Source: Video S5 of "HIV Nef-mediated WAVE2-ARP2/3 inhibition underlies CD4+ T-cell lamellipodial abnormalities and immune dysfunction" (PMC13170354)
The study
The authors use time-lapse imaging, electron microscopy, small-molecule inhibitors and proteomics to ask how HIV alters the actin cytoskeleton and shape of primary human CD4+ T cells.

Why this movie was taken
It is the drug comparison in uninfected cells, to be set against the shapes of infected cells. A title card reads "Primary human uninfected CD4+ T cells, actin cytoskeleton regulators". The methods list ML 141 (10 µM, CDC42), EHT 1864 (20 µM, Rac proteins), IPA3 (50 µM, PAK1/2) and CK-666 (200 µM, ARP2/3). The clips are probably shown one after another; their order, and whether an untreated clip is included, are not stated, so rely on on-screen labels. Transmitted-light images, greyscale, with no fluorescent marker mentioned for this movie. The methods give one frame per second, played at 25 frames per second; no clock is visible in the two frames checked, and the file has many repeated frames. Scale bar 10 µm in the last frame.

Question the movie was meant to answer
How do the shape and movement of uninfected CD4+ T cells look under each inhibitor, and do they differ between inhibitors?

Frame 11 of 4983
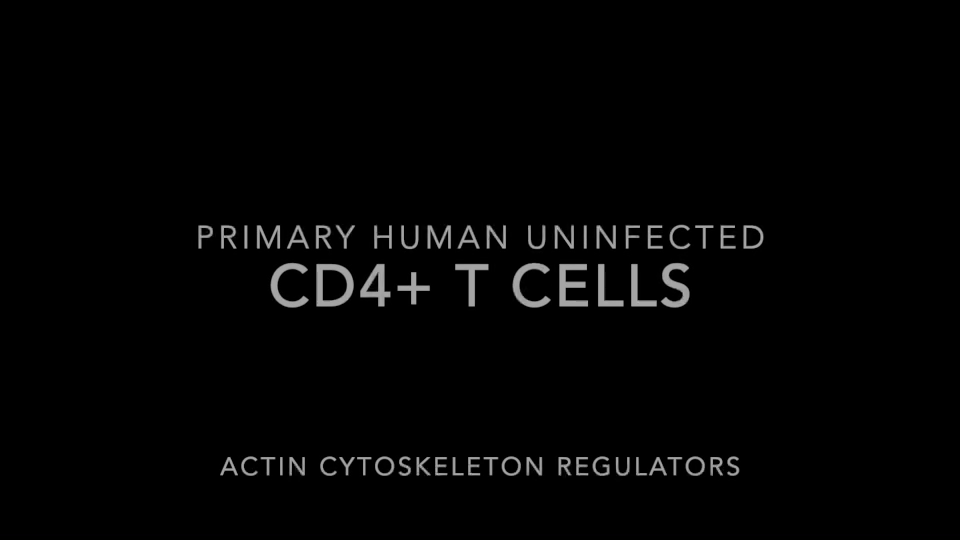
The system is the cortical actin network of primary human CD4+ T cells, the thin, fast-turning layer under the plasma membrane that sets cell shape and drives crawling. In T cells and other leukocytes, CDC42 and Rac are membrane-bound switches. When GTP-loaded, CDC42 activates WASP and Rac activates the WAVE complex, and both turn on ARP2/3, which nucleates branched filaments that push out lamellipodia and ruffles. CDC42 and Rac also activate PAK1/2, kinases that tune filament turnover (through LIM kinase and cofilin) and contractility. Myosin II, mainly under RhoA, squeezes the rear and can drive blebs where the cortex weakens.

The inhibitors cut this pathway at different levels: ML 141 at CDC42, EHT 1864 at Rac, IPA3 at PAK1/2 and CK-666 at ARP2/3 itself. If branched actin dominates shape, blocking ARP2/3 should remove broad, sheet-like protrusions, perhaps leaving spikes or blebs; blocking one upstream switch may be partly compensated by the other. Without virus, any change reflects the drug and the cell's own machinery, giving a reference for infected cells.

No cell is visible yet: the title card establishes only that the cells are uninfected and that actin regulators are the theme, so their starting shape and motility remain unknown.

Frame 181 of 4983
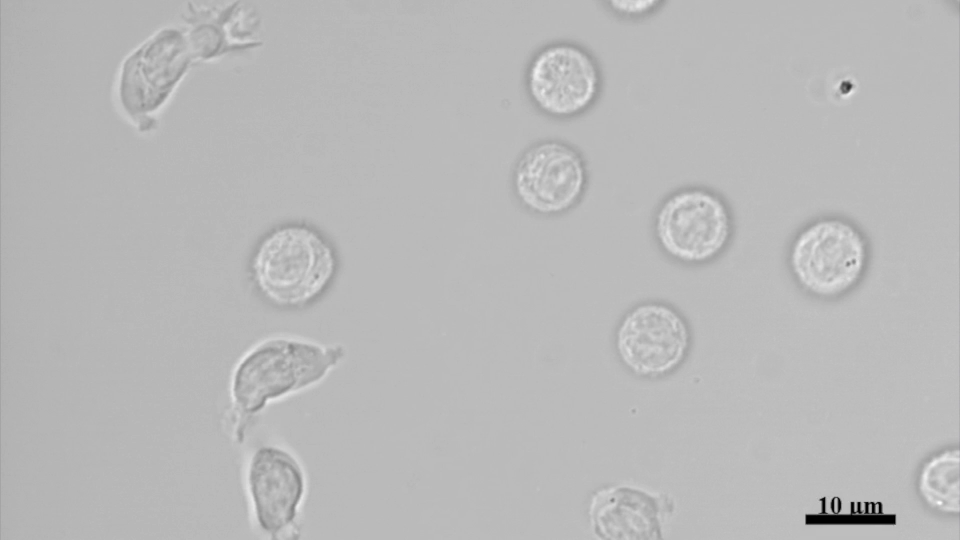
CDC42 is the first switch to be blocked: the label names ML 141, and these T cells still split into two shape states. Six whole cells are near-spherical, about 7–9 µm across, with no broad protrusion, as expected when cortical tension is even and no front has been chosen. At least three others are elongated and asymmetric. One curved cell, roughly 12 µm long, tapers to a knobbed tip at each end, and another narrows near a cluster of thin, pointed projections, though a second cell may be touching it there.

Polarised shape is therefore possible in this drug. Rac and WAVE could still be driving ARP2/3, or inhibition may be incomplete. In crawling T cells, a narrow knobbed end is often a uropod, the myosin-squeezed rear, but one frame cannot show which end leads or whether any cell moves. Without an untreated clip so far, the round cells could equally be resting or poorly attached, rather than rounded by ML 141.

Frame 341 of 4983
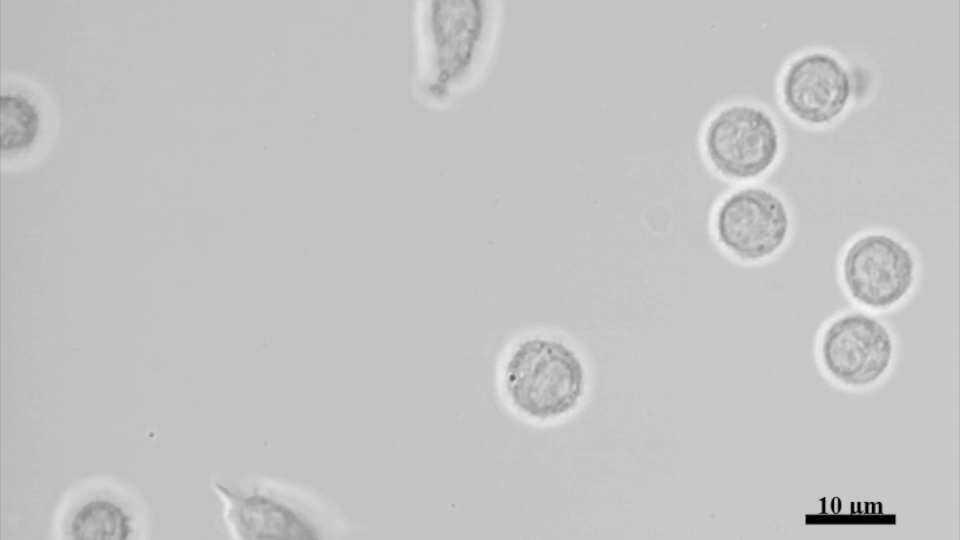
Under ML 141 the two shape states now behave differently: the round cells mostly drift while the elongated ones keep remodelling. Most round neighbours shift roughly 20 µm in broadly the same direction, first briefly one way and then back across the field, while a particle, probably stuck to the glass, stays put. That fits passive transport of poorly attached cells, supporting weak adhesion as one reason for their rounding. The largest is not entirely inert: a small projection appears at its edge and is later gone, perhaps a local actin push or a bleb.

The cell with clustered projections travels largely with the drift, but it forks, becomes multi-lobed and then tapers to a knob. The curved cell slims and moves about 10 µm away from its round neighbour before leaving view, so drift alone does not explain it; crawling is likely.

Active shape change therefore persists in this drug, probably through Rac-driven ARP2/3 and myosin, or incomplete CDC42 block. The cells' altered contrast is a focus shift.

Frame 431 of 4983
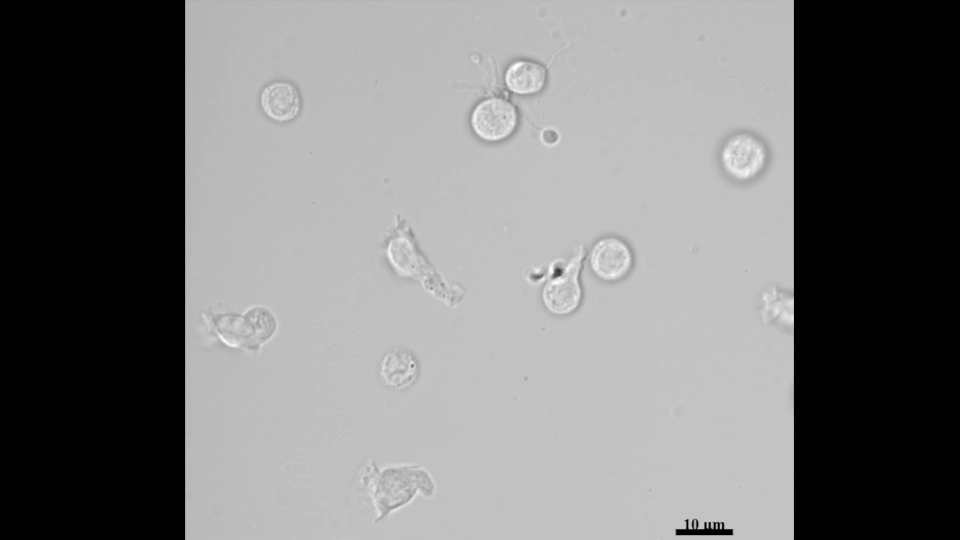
The elongated T cells here are driving their own movement. In a second field, still probably ML 141, one forked cell with a long pointed tail shortens, rounds up and stretches into a spindle while travelling at least 10 µm past particles that stay put, so bulk drift cannot carry it. Near a round neighbour, another cell pushes out a broad, uneven front and narrows behind, suggesting actin-driven protrusion with myosin squeezing the rear. If CDC42 is blocked, Rac-WAVE input to ARP2/3 could sustain this.

A round cell also sinks into focus, strengthening the idea that some round cells have only just settled.

The current frame is another field without a visible drug label, so I cannot assign its treatment. Round cells again coexist with tailed, ruffled ones, one nearly 20 µm long. Long hair-like strands radiate from where two round cells meet, and one appears to reach a small round body; they could be filopodia, retraction fibres or membrane tethers.

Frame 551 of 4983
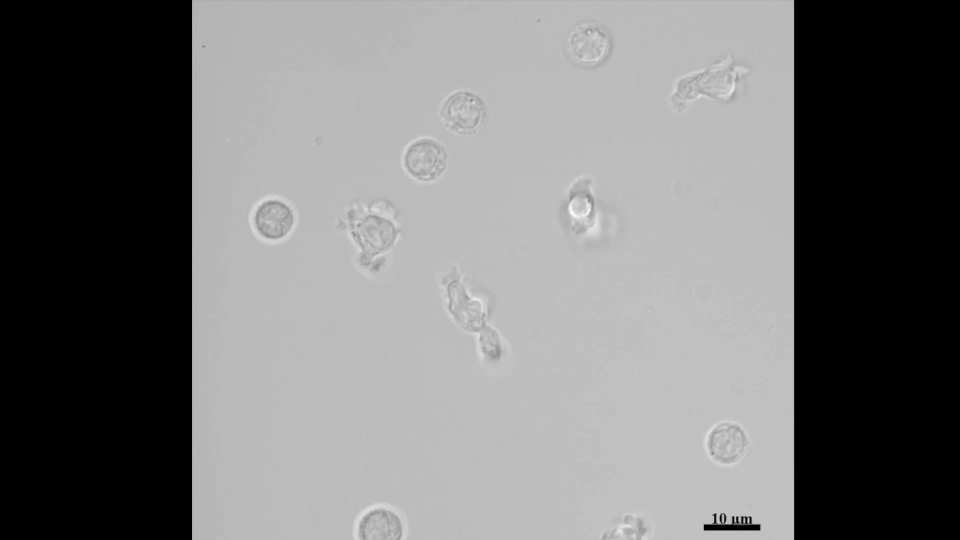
These T cells can switch between the two shape states. The teardrop cell withdraws its tail, becomes round and then slips about 10 µm away from particles that stay fixed, in the same direction as its round neighbours. Losing its polarity probably cost it adhesion too, so roundness need not mean a cell never polarised.

The polarised cells keep remodelling and move farther than that drift. The central one travels over 20 µm, its ruffled front leading and narrow end trailing; the ragged cell entering from the side also outruns a nearby round cell. ARP2/3-driven protrusion with a myosin-squeezed rear would explain this, though their fronts mostly face down the drift, so flow may assist or orient them.

The hair-like strands and small round body travel with the cell pair, which favours filopodia or membrane tethers over retraction fibres anchored to the glass.

The current frame is another unlabelled field, again mixing round and ruffled cells. One shape is pinched into two lobes, either one cell with a tight waist or two touching; its treatment remains unassigned.

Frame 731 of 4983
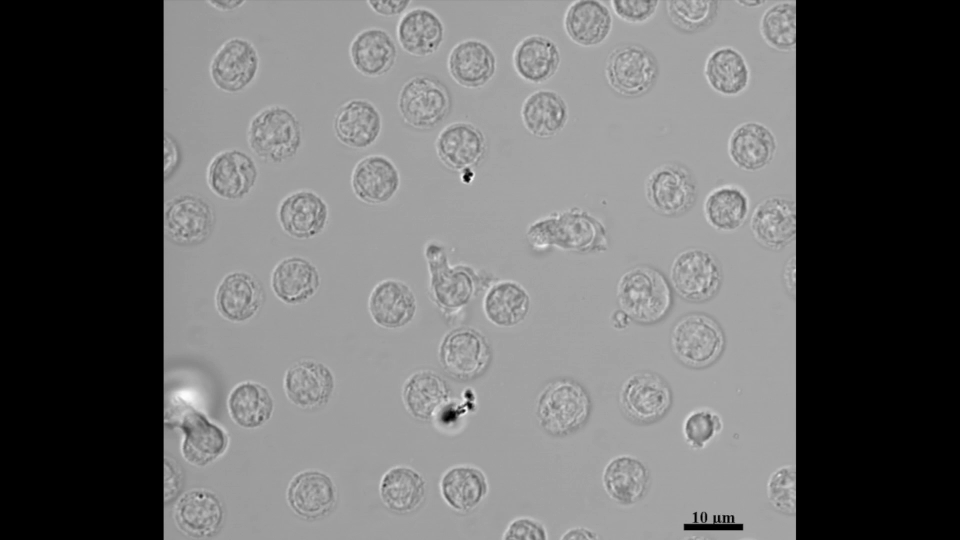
Polarised T cells in the last CDC42-inhibitor field steer themselves. The next card introduces the Rac inhibitor, so the unassigned fields were probably ML 141 too. Round cells drift roughly 7–13 µm one way; one ruffled cell outruns them, another moves against them and a third travels about 12 µm across them, ragged front first and knobbed end behind. This weakens my suggestion that flow orients the fronts and supports actin-driven crawling. The pinched shape stays in place while its upper lobe rounds and leaves focus above a persistent stalk, favouring one cell anchored by its tail.

With EHT 1864, which holds Rac in an inactive state, nearly all of roughly 40 cells are round, about 8 µm across. A few still polarise: one has a long knobbed tail and another is ruffled and about 13 µm long. Losing Rac-WAVE input to ARP2/3 could favour rounding, but the denser field and missing untreated control prevent attribution. A small, dark, blebbed cell may be dying.

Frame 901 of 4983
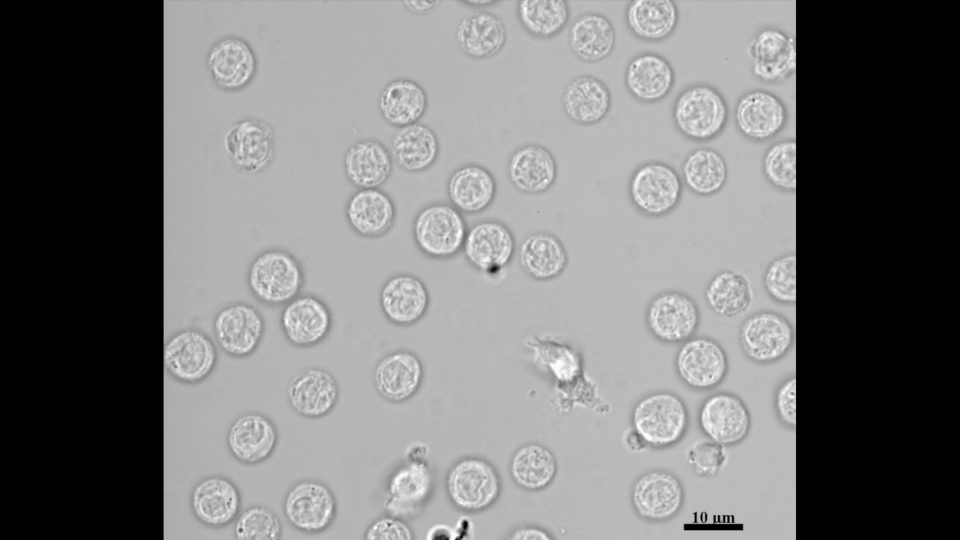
With Rac inhibited, most T cells remain round and are carried passively, while the few polarised ones keep rebuilding their edges. Round neighbours drift together by roughly 13–28 µm, again suggesting weak adhesion. The cell with the knobbed tail mostly shares this drift, but it forks, broadens and gathers its body ahead of a small trailing knob, opening about 12 µm more distance from its round neighbour. Some active crawling is therefore likely. The other ruffled cell largely travels with its neighbours, yet its body repeatedly lifts out of focus above ragged margins.

CDC42–WASP could still be feeding ARP2/3 here, or formins, residual Rac and myosin may contribute. Roundness is not complete quiescence either: at least one smooth round cell becomes scalloped, through small ruffles or blebs.

The small, dark, blebbed cell stays nearly fixed as others pass and becomes pale and ragged. It is evidently anchored, so spreading is now as plausible as dying.

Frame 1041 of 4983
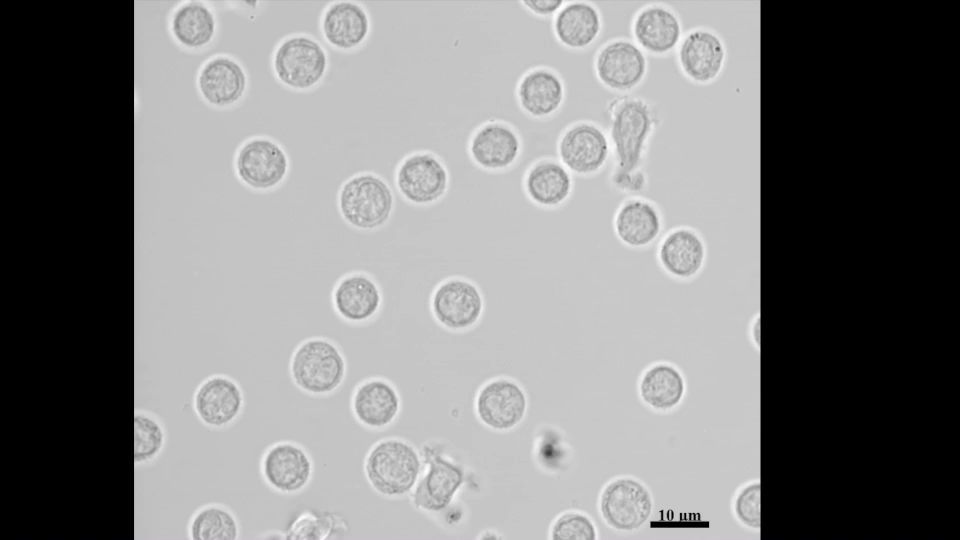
Rac inhibition, if this new unlabelled field is still EHT 1864, leaves a few T cells able to hold a front and rear and crawl. One cell travels about 27 µm, roughly 10 µm more than its round neighbours. It narrows, bends, spreads into several corners and re-forms a club shape with a fringed front and trailing knob, as repeated protrusion and rear retraction would produce. Another heads out of view against the drift, body first and knob last, so flow cannot have carried it. A third ragged cell largely shares the drift but lags enough to close on a round neighbour, probably through partial adhesion.

CDC42–WASP–ARP2/3 or residual Rac could supply these fronts, with myosin pulling in the rears. The round majority drift nearly 20 µm together without visibly polarising. Rac loss may therefore limit how many cells become polarised more than it disables those that do, but without an untreated clip this remains a guess.

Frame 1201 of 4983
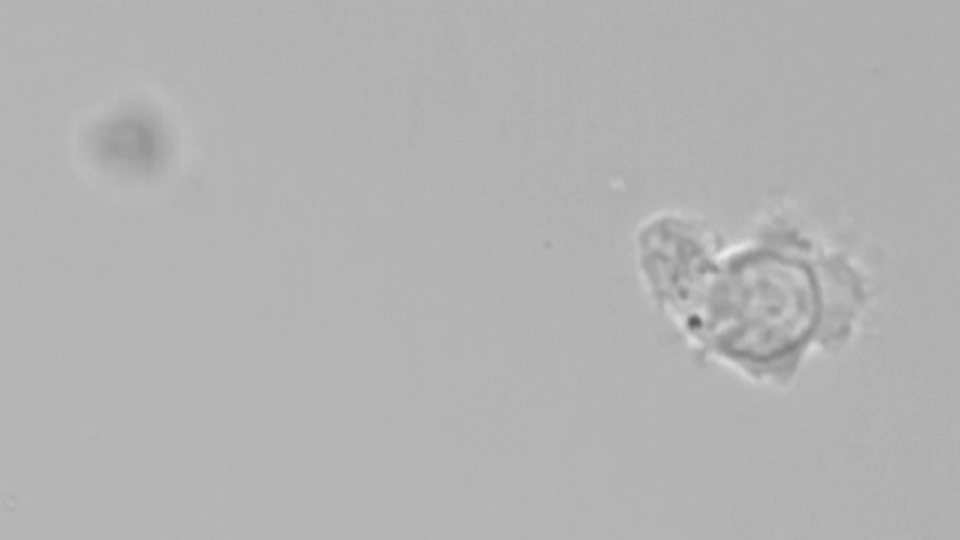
Rac-inhibited T cells keep changing shape in both directions. The next card names the PAK1/2 inhibitor, so the preceding unlabelled fields were probably EHT 1864. In the last of these, a lumpy cell becomes nearly round with one small edge bulge, while another spreads into a many-cornered shape and outpaces round neighbours by a few micrometres. The cell with the trailing knob narrows behind its ragged front but largely shares the drift, and a crescent-shaped cell compacts while edging against it. Residual ARP2/3 activity, probably through CDC42–WASP, and myosin could sustain this.

IPA-3 acts lower down, preventing PAK activation while leaving WASP and WAVE able to drive ARP2/3. The first cell shown has a thick, round body with thin, scalloped sheets on several sides and a granular lobe opposite the broadest. That suggests branched-actin protrusion persists, the lobe perhaps being a uropod, though a round cell overlapping a spread one remains possible. One frame reveals neither direction nor motility.

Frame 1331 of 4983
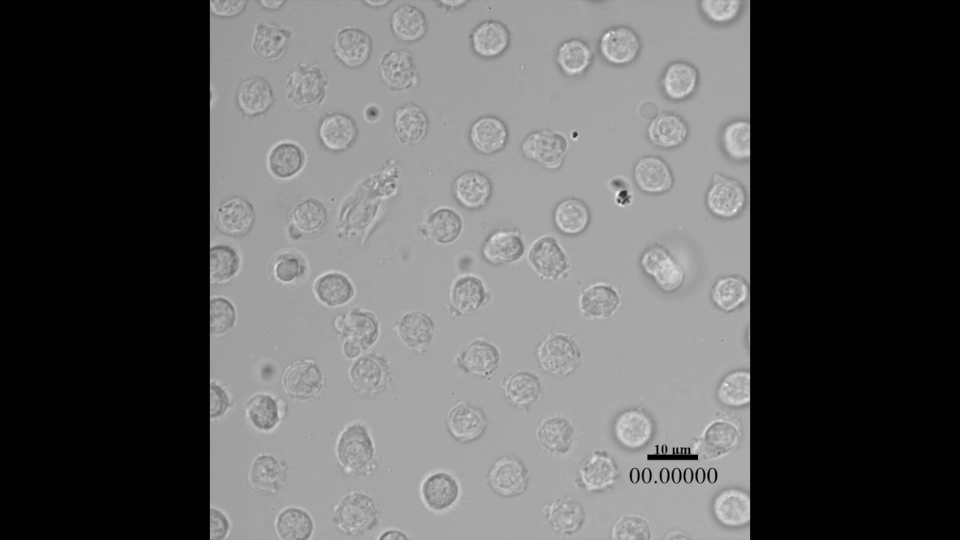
PAK1/2-inhibited T cells keep thin, scalloped protrusions and remodel them, though the cell shown gives no clear sign that they drive its travel. Its lobe and broadest sheet swing round together early on. The cell then moves about three body-widths in all, at first away from the sheet and later roughly sideways to it, while a second ragged cell enters in the same direction. Loose attachment and drift explain this better than crawling. The sheets beside the lobe shrink, one fan persists and short spikes edge the opposite flank, so actin assembly, probably through ARP2/3, seems to continue without PAK activity.

The lobe stays joined by its waist, favouring one cell. Its spiky, fringed end and initially leading position weaken my uropod suggestion.

The current unlabelled field, probably still IPA-3, holds over 50 cells. Most are round, about 7–8 µm across, and many have finely scalloped edges; one ragged cell stretches about 18 µm. PAK inhibition therefore may not abolish polarity, though dose efficacy is unverified.

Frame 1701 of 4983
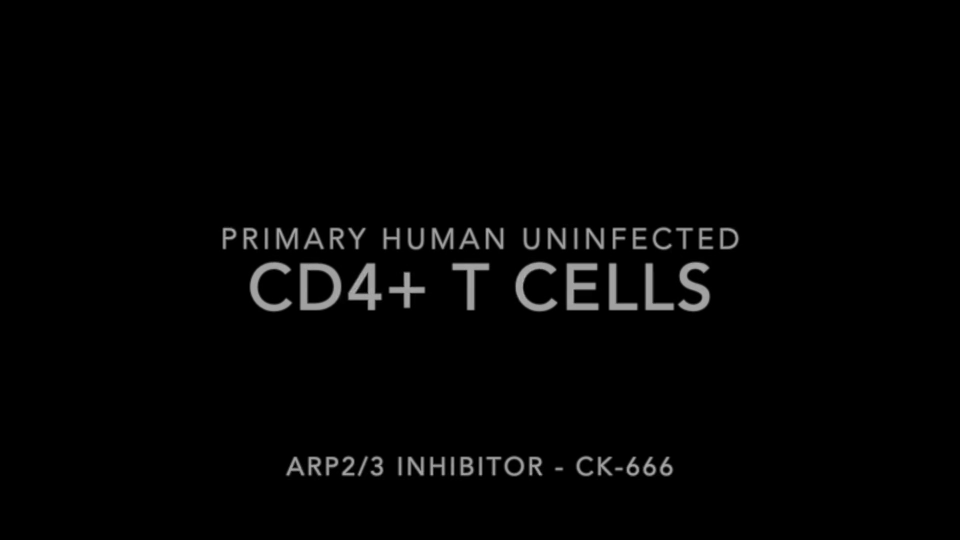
PAK1/2-inhibited T cells keep their scalloped edges and can still hold a long shape, but few travel independently. The next card names CK-666, so these unlabelled fields were probably IPA-3. In the crowded field the ragged cell stays about 18 µm long yet shifts only some 5 µm, little more than its round neighbours, so its elongation does not amount to effective crawling. Another cell is more convincing: it lengthens, with a frilly sheet at one end and a taper at the other, and moves about 8 µm while a nearby round cell barely moves. ARP2/3-driven protrusion probably continues without PAK activity.

In the sparser field, one cell carries a smooth bulbous lobe, a second extends to about 15 µm with a knobbed end, and a third has several rounded projections. These could be uropods or myosin-driven blebs.

CK-666 locks ARP2/3 inactive, below CDC42 and Rac, but spares formins. Losing sheets while keeping blebs or spikes would support ARP2/3 as their source; no treated cell is visible yet.

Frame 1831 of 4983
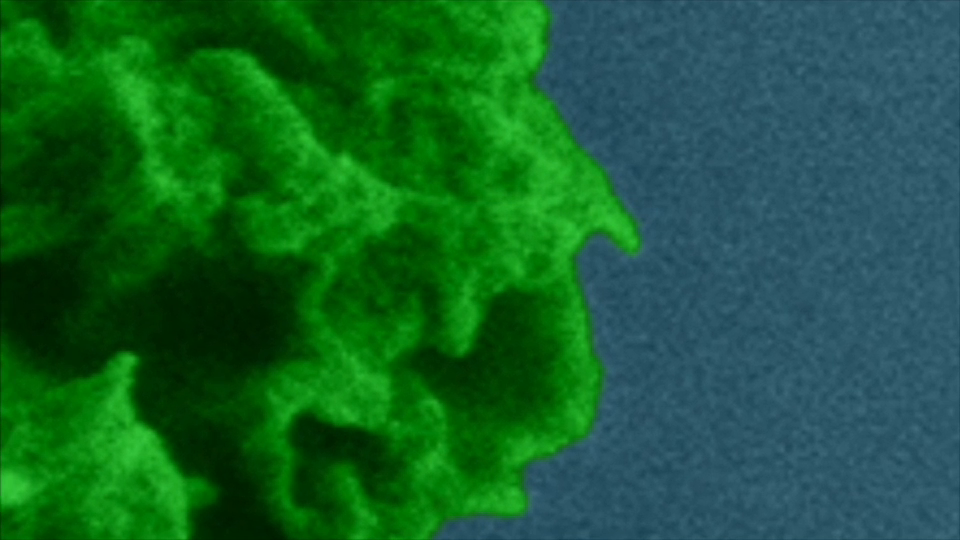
The system here is a polarised T cell fixed in mid-shape, so nothing moves: the view only closes in on its front. This appears to be a scanning electron micrograph, with artificial colour rather than an actin stain. It follows the CK-666 card, but its treatment and infection status are not given, so I would not read it as a drug effect.

The labels place the lamellipodium at the broad end, the nucleus in the swollen body, and the mitochondria and centrosome in the tapering rear that ends in a uropod. Those organelles are annotations, since only the surface is visible. The front carries folded sheets, hollows and pointed edges, as ARP2/3-driven ruffling would produce. The rear has lengthwise wrinkles, consistent with myosin squeezing, and trails thin strands, probably retraction fibres or tethers.

This anatomy supports reading the ragged ends of the live cells as fronts and the knobbed ends as uropods. CK-666's effect remains unseen.

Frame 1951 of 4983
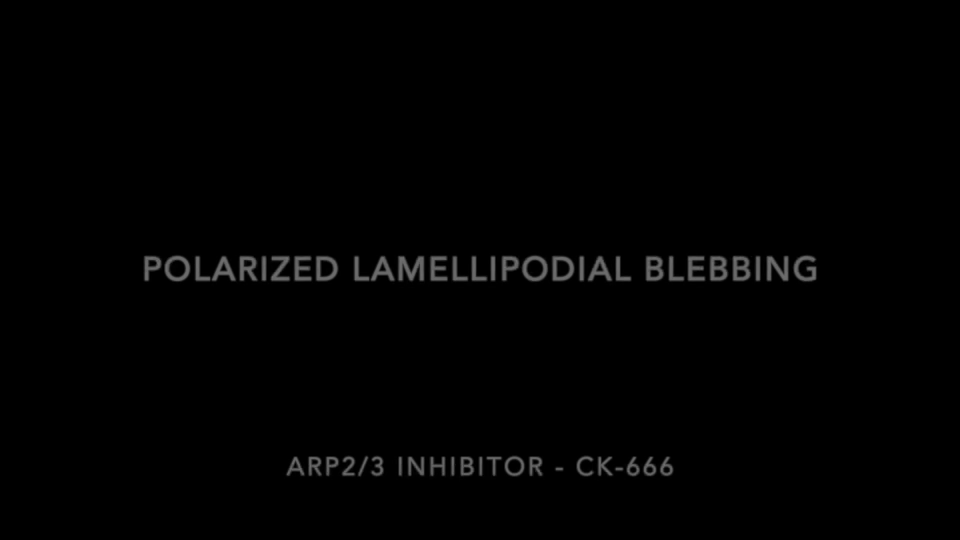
ARP2/3 is now shown at the level where CK-666 acts. In the diagram the complex sits at each filament junction, joining a daughter branch to its mother, and the drug blocks it directly. Other work shows that CK-666 holds ARP2/3 inactive, so new branches fail to form while existing ones are lost through normal turnover. Following straight on from the close-up of the front, the diagram suggests that the micrograph illustrates normal lamellipodial structure rather than a treated cell.

The next card names the authors' reading under CK-666: "polarized lamellipodial blebbing". A bleb is driven by myosin-generated pressure lifting membrane off a weakened cortex, so it needs no branched actin to inflate. If the card is right, smooth round bulges should swell within seconds and retract more slowly, mostly at one end. That would mean these cells keep a front without making sheets there. No live CK-666-treated cell is visible yet, so this remains untested.

